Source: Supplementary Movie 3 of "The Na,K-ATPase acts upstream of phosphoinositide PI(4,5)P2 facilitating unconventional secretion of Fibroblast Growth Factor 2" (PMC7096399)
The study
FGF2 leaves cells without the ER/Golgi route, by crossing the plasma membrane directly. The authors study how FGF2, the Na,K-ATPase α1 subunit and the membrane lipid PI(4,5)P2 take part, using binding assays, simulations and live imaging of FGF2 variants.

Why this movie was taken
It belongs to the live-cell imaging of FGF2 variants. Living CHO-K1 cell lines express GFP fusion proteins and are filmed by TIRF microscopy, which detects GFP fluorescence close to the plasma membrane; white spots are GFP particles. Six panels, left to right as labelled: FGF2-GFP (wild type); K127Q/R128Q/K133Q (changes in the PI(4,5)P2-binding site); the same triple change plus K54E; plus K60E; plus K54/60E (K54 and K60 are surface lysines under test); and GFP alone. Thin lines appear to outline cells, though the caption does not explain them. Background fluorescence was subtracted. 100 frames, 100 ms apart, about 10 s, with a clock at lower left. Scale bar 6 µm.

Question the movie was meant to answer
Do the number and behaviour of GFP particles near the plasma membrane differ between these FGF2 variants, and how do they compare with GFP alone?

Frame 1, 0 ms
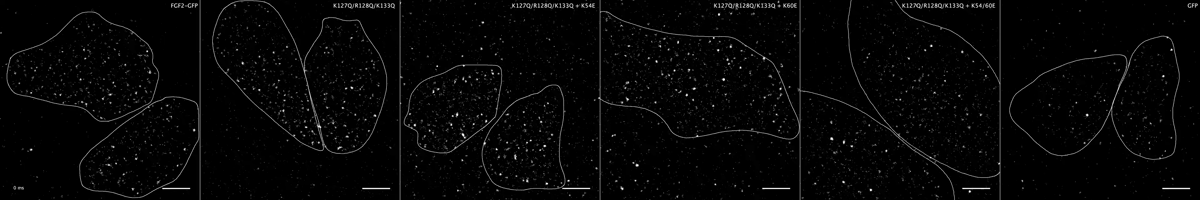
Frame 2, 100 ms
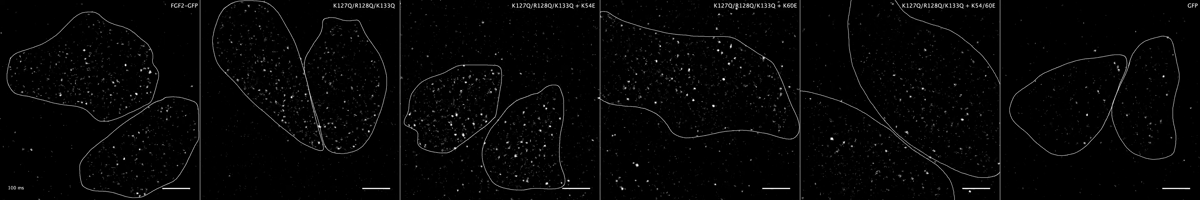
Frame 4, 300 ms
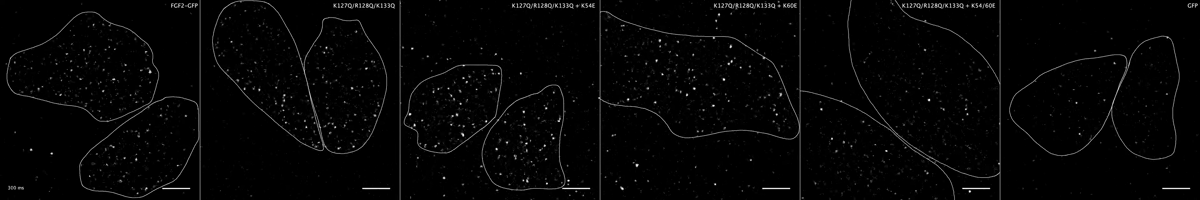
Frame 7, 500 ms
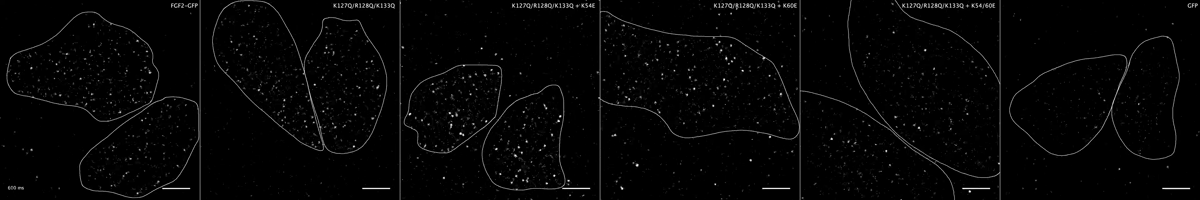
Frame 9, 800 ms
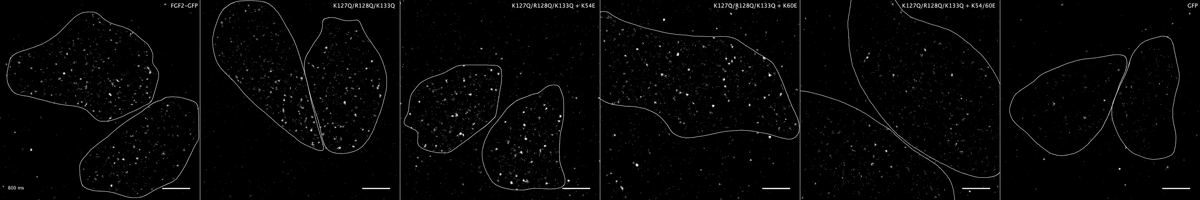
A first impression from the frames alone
FGF2 with a weakened PI(4,5)P2 site populates the membrane zone as densely and as durably as wild type. Frames/notes: both lines start near 30 particles per 100 µm² and both end near 20. Both turn over faint particles at the same rate, and both have a similar number of sites held for seconds. Established: the basic patch K127/R128/K133 binds PI(4,5)P2. Inference: arrival and dwell at the inner membrane are not mainly set by this lipid contact, so another hold acts first (α1 through K54/K60 is a candidate) and the lipid site may matter later, for oligomerisation or crossing. Residual lipid binding or higher expression of the mutant could give the same picture.

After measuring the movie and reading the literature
Lipid-site mutant FGF2 gathers at membrane like normal
In two cells of each line, FGF2 with changes in its PI(4,5)P2-binding site shows about as many particles near the cell membrane, lasting about as long, as normal FGF2; the equal numbers are a published result of the source paper, and what the equal durations mean is untested.

Two tests that would settle the mechanism, TIRF after alpha1 loss and after acute PI(4,5)P2 loss, were not found in the paper and cannot be run on a movie.

FGF2 must reach the inner face of the plasma membrane before it can cross. PI(4,5)P2 binds it through K127, R128 and K133; the sodium pump subunit alpha1 through a surface that includes K54 and K60. The first reader saw that the lipid-site mutant looks as abundant and as long-lived as wild type.

In two cells of each line this is right. Density is 28.0 and 23.4 per 100 um2 in wild type and 26.1 and 26.8 in the mutant, and the match holds at four detection thresholds. Both decline, less than the reader estimated. Arrivals are alike (93, 93 against 88, 87 per 100 um2 per second). Persistence matches after correction for chance, compression and brightness. In the same movie, K54/60E in the triple background and GFP are clearly sparser. The two wild-type cells differ as much from each other as from the mutant, so only a large difference is excluded.

The count result is published. Fig. 8 gives the triple mutant 1.04 of wild type after area and expression normalisation and 0.68 when K54/60E is added; the text concludes that alpha1 acts before PI(4,5)P2. Fig. 9 shows the triple mutant poorly secreted, so the lipid site matters later, as the reader guessed.

Duration was not found in the paper. Its meaning is unresolved because the controls disagree. In this movie, matched 2 s persistence falls with K54/60E (0.19, 0.22) and GFP (0.09, 0.10). In Movie 2, K54/60E (0.27, 0.23) and GFP (0.22, 0.24) equal wild type (0.25, 0.16). GFP there also exceeds wild type in faint spots, but not in bright ones. Some held spots lie on bare glass, though none in the mutant panel, and a reviewer asked about aggregates.

That alpha1 is the other hold remains inference. Half of recruitment survives K54/60E, single K54E or K60E in the triple background has no significant effect, and alpha1-depleted controls were noted as missing. Later work finds that C95A and C77/95A FGF2 is also less recruited, and reviews still give PI(4,5)P2 a recruiting role.

Verdict: the observation is real in the four cells counted and its main part is already published; the duration extension is weak and untested.

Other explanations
1. Expression or display scaling makes two cells look alike. For: in Movie 2 GFP equals or exceeds WT at threshold 8 (30.1, 33.5 vs 24.6, 28.7). Against: at threshold 30 GFP is below WT (1.6, 3.1 vs 6.6, 5.0), and in Movie 3 WT and 3Q agree at all four thresholds; Fig. 8 normalises for expression. About 0.15 as the full explanation of equal counts.
2. Held sites are largely aggregates or puncta near the membrane, or stuck on glass, rather than FGF2 held by alpha1 or lipid. For: persistence rises with brightness in nearly every cell; GFP in Movie 2 matches WT at equal brightness; glass has held sites (3 in WT panel, one present in all frames; 4 in the Movie 2 GFP panel); reviewer raised aggregates. Against: 0 held glass sites in the 3Q panel, so glass does not explain its sites; GFP has few held sites in Movie 3 (0.5, 0.7 per 100 um2 vs 14.5-18.9) and fewer or equal in Movie 2 (2.2, 5.4 vs 9.5, 5.8). About 0.35.
3. Residual lipid binding by the mutant. Not tested in the figures seen. About 0.15.
4. Some WT spots are exported FGF2 outside the cell while the mutant has more inside, totals matching by chance. Fig. 9d secretion differs strongly, so the two populations need not be the same; TIRF of GFP alone cannot separate them. About 0.15.
5. Video compression prolongs spots. Keyframe-only persistence agrees. About 0.03.

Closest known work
Nearest: PMC7096399 (source, opened): same mutant, assay and conclusion for particle number. Left over as new: only the duration comparison in two cells per line.
PMC10945597 (eLife 2024, passages opened): same TIRF assay; FGF2 C95A and C77/95A less recruited. Different mutants, counts.
PMC9010882 (2022 review, passages opened): alpha1 as landing platform, yet lists membrane recruitment as a PI(4,5)P2 role.
PMC8986318 (eLife 2022, passages opened): lists recruitment as a PI(4,5)P2 role; cites about 200 ms translocation events.
PMC12669245 (Nat Commun 2025, passages opened): Na,K-ATPase as auxiliary factor accumulating FGF2.
Not opened: Dimou et al. 2019, J Cell Biol, which set up the assay; the one id I tried from memory was not in the open collection. It may report lifetimes or this mutant.

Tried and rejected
Codec artefact: rejected (keyframe-only persistence). Duplicates and saturation: rejected. Chance overlap and brightness bias: corrected, match remains. Threshold choice: match holds at 8, 15, 30, 45. My own earlier claim that raw GFP exceeds WT in Movie 2: narrowed, true only for faint spots (threshold 8), not at 15 or 30. Persistence as a readout of alpha1 binding: holds in Movie 3, fails in Movie 2, so not used.

